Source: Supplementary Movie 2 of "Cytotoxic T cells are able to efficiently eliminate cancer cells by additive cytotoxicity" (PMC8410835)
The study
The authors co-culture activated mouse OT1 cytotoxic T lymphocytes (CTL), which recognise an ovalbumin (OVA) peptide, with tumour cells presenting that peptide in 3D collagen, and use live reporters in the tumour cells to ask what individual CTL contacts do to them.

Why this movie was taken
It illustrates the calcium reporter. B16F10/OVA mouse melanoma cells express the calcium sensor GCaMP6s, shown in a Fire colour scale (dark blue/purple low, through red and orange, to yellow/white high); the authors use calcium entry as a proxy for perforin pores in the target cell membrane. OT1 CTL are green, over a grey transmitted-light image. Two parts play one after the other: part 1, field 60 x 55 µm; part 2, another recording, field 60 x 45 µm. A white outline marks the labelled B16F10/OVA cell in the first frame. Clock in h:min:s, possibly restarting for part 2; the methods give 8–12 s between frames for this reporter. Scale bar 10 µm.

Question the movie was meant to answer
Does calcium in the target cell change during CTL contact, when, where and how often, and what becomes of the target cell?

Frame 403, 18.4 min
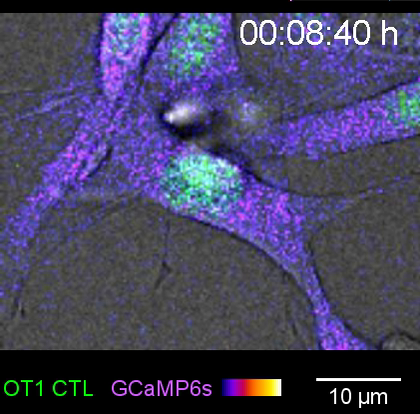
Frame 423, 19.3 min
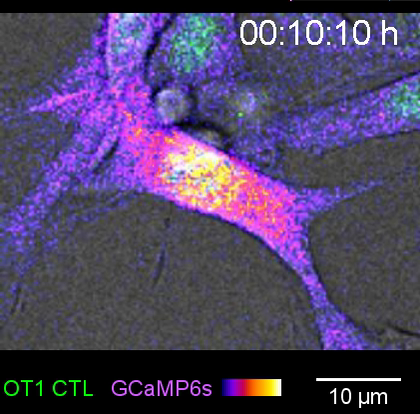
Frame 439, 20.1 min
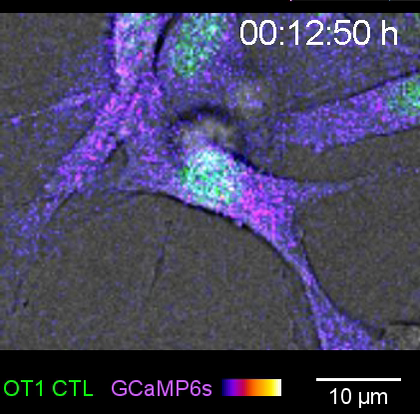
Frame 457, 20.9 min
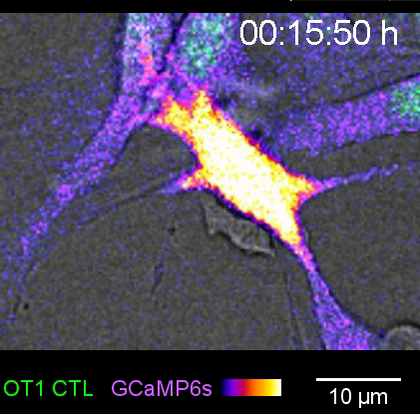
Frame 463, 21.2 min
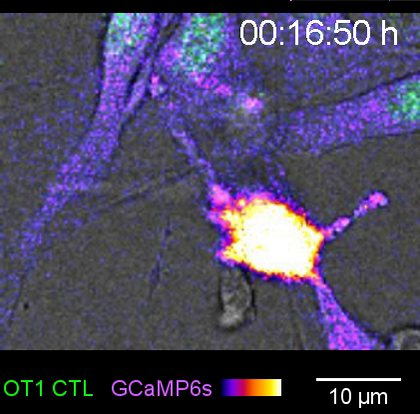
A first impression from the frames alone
CTL flattening coincides with or just precedes several target calcium rises. Seen: a CTL is flattened at 5:50-6:10 around the 6:00 rise, the second CTL flattens by 9:40 before the 10:00 rise, the probable first CTL flattens by 11:30 before the 11:40 rise, and the lower CTL flattens at 15:40-15:50 as calcium saturates. The shoulder CTL rounds up from 7:20 while calcium falls. Established: CTL force and membrane tension in the target can increase perforin activity. Inference: each CTL may cycle between pressing or spreading and rounding, with secretion or pore formation tied to the pressing phase. Not every rise (for example 4:10 and 7:00) has a clear matching shape change.

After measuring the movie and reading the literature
One flattening T cell preceded one calcium spike
In one clear case out of nine calcium rises in this tumour cell, a killer T cell pressed flat just before the spike and then sprang back, but the other rises do not show that flattening goes with the hits.

First, what is missing or came out against the claim. A link between T-cell flattening and hits needs a force or actin reporter, a granule-release reporter and many T cell-target pairs; none can be had from this file. The tests that could be run, shape against calcium with shuffled event times and a second movie, did not support it.

Calcium. The target has nine rises: 4:10, 5:10-5:20, 6:00, 7:00, 10:00, 11:40, 13:10, 14:00 (small) and 15:10 (lethal). The 6:00 step rides on a high signal and a neighbour's control box jumps with it. For the first four the T cell is too faint to measure.

Shape. In 1 of 9 rises flattening clearly comes first. The second T cell, soon after landing, drops in rim height from 35 to 19, 13 and 9 px between 9:30 and 10:00; calcium jumps at 10:00; the cell then recovers to 26 px by 10:30. Background texture is steady, though this cell could have moved in depth.

The others do not follow. At 13:10 the same cell is a tall dome. At 14:00 it drops at onset and more afterwards. At 11:40 it had dipped 20-30 s before but had recovered, and the other T cell had long been elongated: ambiguous. In the lethal attack the lower T cell lengthens mildly from 15:10 and strongly (aspect ratio 2.67) only at 15:50, 40 s after calcium began and during retraction.

Numbers. Rim height before the five measurable rises is 27.6 px against 26.6 overall (p=0.65). The correlation of -0.38 at 20 s lead falls to -0.06 without the frames before 10:50, while -0.23 remains at 30 s. With five events only a strong, consistent link is excluded.

Elsewhere. Part 1 shows no separate flattening step at its single event. In Movie 5, 0 of 3 clean rises has a height drop; aspect ratio does increase at two of them, one affected by overlay.

The paper uses spreading as a sign of conjugation; the figures and supplements viewed do not time shape against calcium. Synaptic force and degranulation are already linked in OT-1 cells.

Verdict: one genuine flatten-spike-recoil episode, perhaps the first spreading of a newly arrived T cell. Which T cell caused each rise, and why, is untested. Labelled membrane plus a granule-release reporter over many first contacts would decide.

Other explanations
1. Pressing or spreading precedes and promotes secretion or perforin pores. For: order and recoil at 10:00; published force-degranulation link in OT-1 CTL. Against: 13:10, 14:00, lethal attack, Movie 5. The deciding tests (force or actin reporter, degranulation reporter, many pairs) cannot be run on this file. About 10% as a general rule here.
2. Target contraction reshapes the CTL. For: the lower CTL elongates strongly 30-40 s after the lethal rise while the target pulls in. Against: mild elongation starts with the rise at 15:10; no target retraction was seen before 10:00. About 60% for the final event only.
3. Focus: a CTL moving out of plane looks thin or vanishes. For: unresolved at 6:30-7:00, very bright at 7:50-8:10. Against for 10:00: background texture is steady (standard deviation 5.2-5.3), though movement of this one cell in depth is not excluded. About 40% for 6:00-7:40.
4. Initial landing: the second CTL arrived about 9:10-9:20, so flattening may be first spreading. For: the only clear case is soon after arrival. Against: a single case. About 50% for 10:00.

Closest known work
Nearest opened: PMC9184626 (passages). OT-1 CTL degranulate where LFA-1 force is exerted in the synapse. Same: mechanics linked to secretion in OT-1 CTL. Differs: position within synapses on artificial surfaces, no whole-cell flattening against target calcium. What is left as new is one timed episode in one T cell, not a relation.
PMC13614940 (opened, passages): actin conformation precedes synaptic force by about 60 s. Same: an ordered mechanical sequence. Differs: passages read do not time perforin hits.
PMC10869718 (not opened, abstract opening): mechanical force contributes to perforin pore formation. Differs: CTL softness and self-protection.
PMC8966475 (not opened, abstract opening): activation signals and CTL force generation. Differs: no target calcium seen in the abstract opening.
PMC4808403: tried, not in the open collection.
No paper found that times whole-CTL flattening against single target spikes; searches covered titles and abstracts only.

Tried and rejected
Fixed-line kymograph for the whole recording: useful only once the second CTL sits on the line. Full outlines of shoulder CTLs not attempted because overlay colour hides edges; rim height used instead, and target movement shifts it late in the movie. The 20 s change score is insensitive when measured at onset (10:00 alone p=0.12), so its negative result is weak evidence. Movie 5 automatic jumps at frames 320 and 390 rejected as mask changes, frames 29-31 as before contact, and smaller jumps at 102, 268, 284 and 312 as unchecked by eye. Lower-CTL masks at 13:30-14:10 unstable, not used. Patch-based drift too noisy.

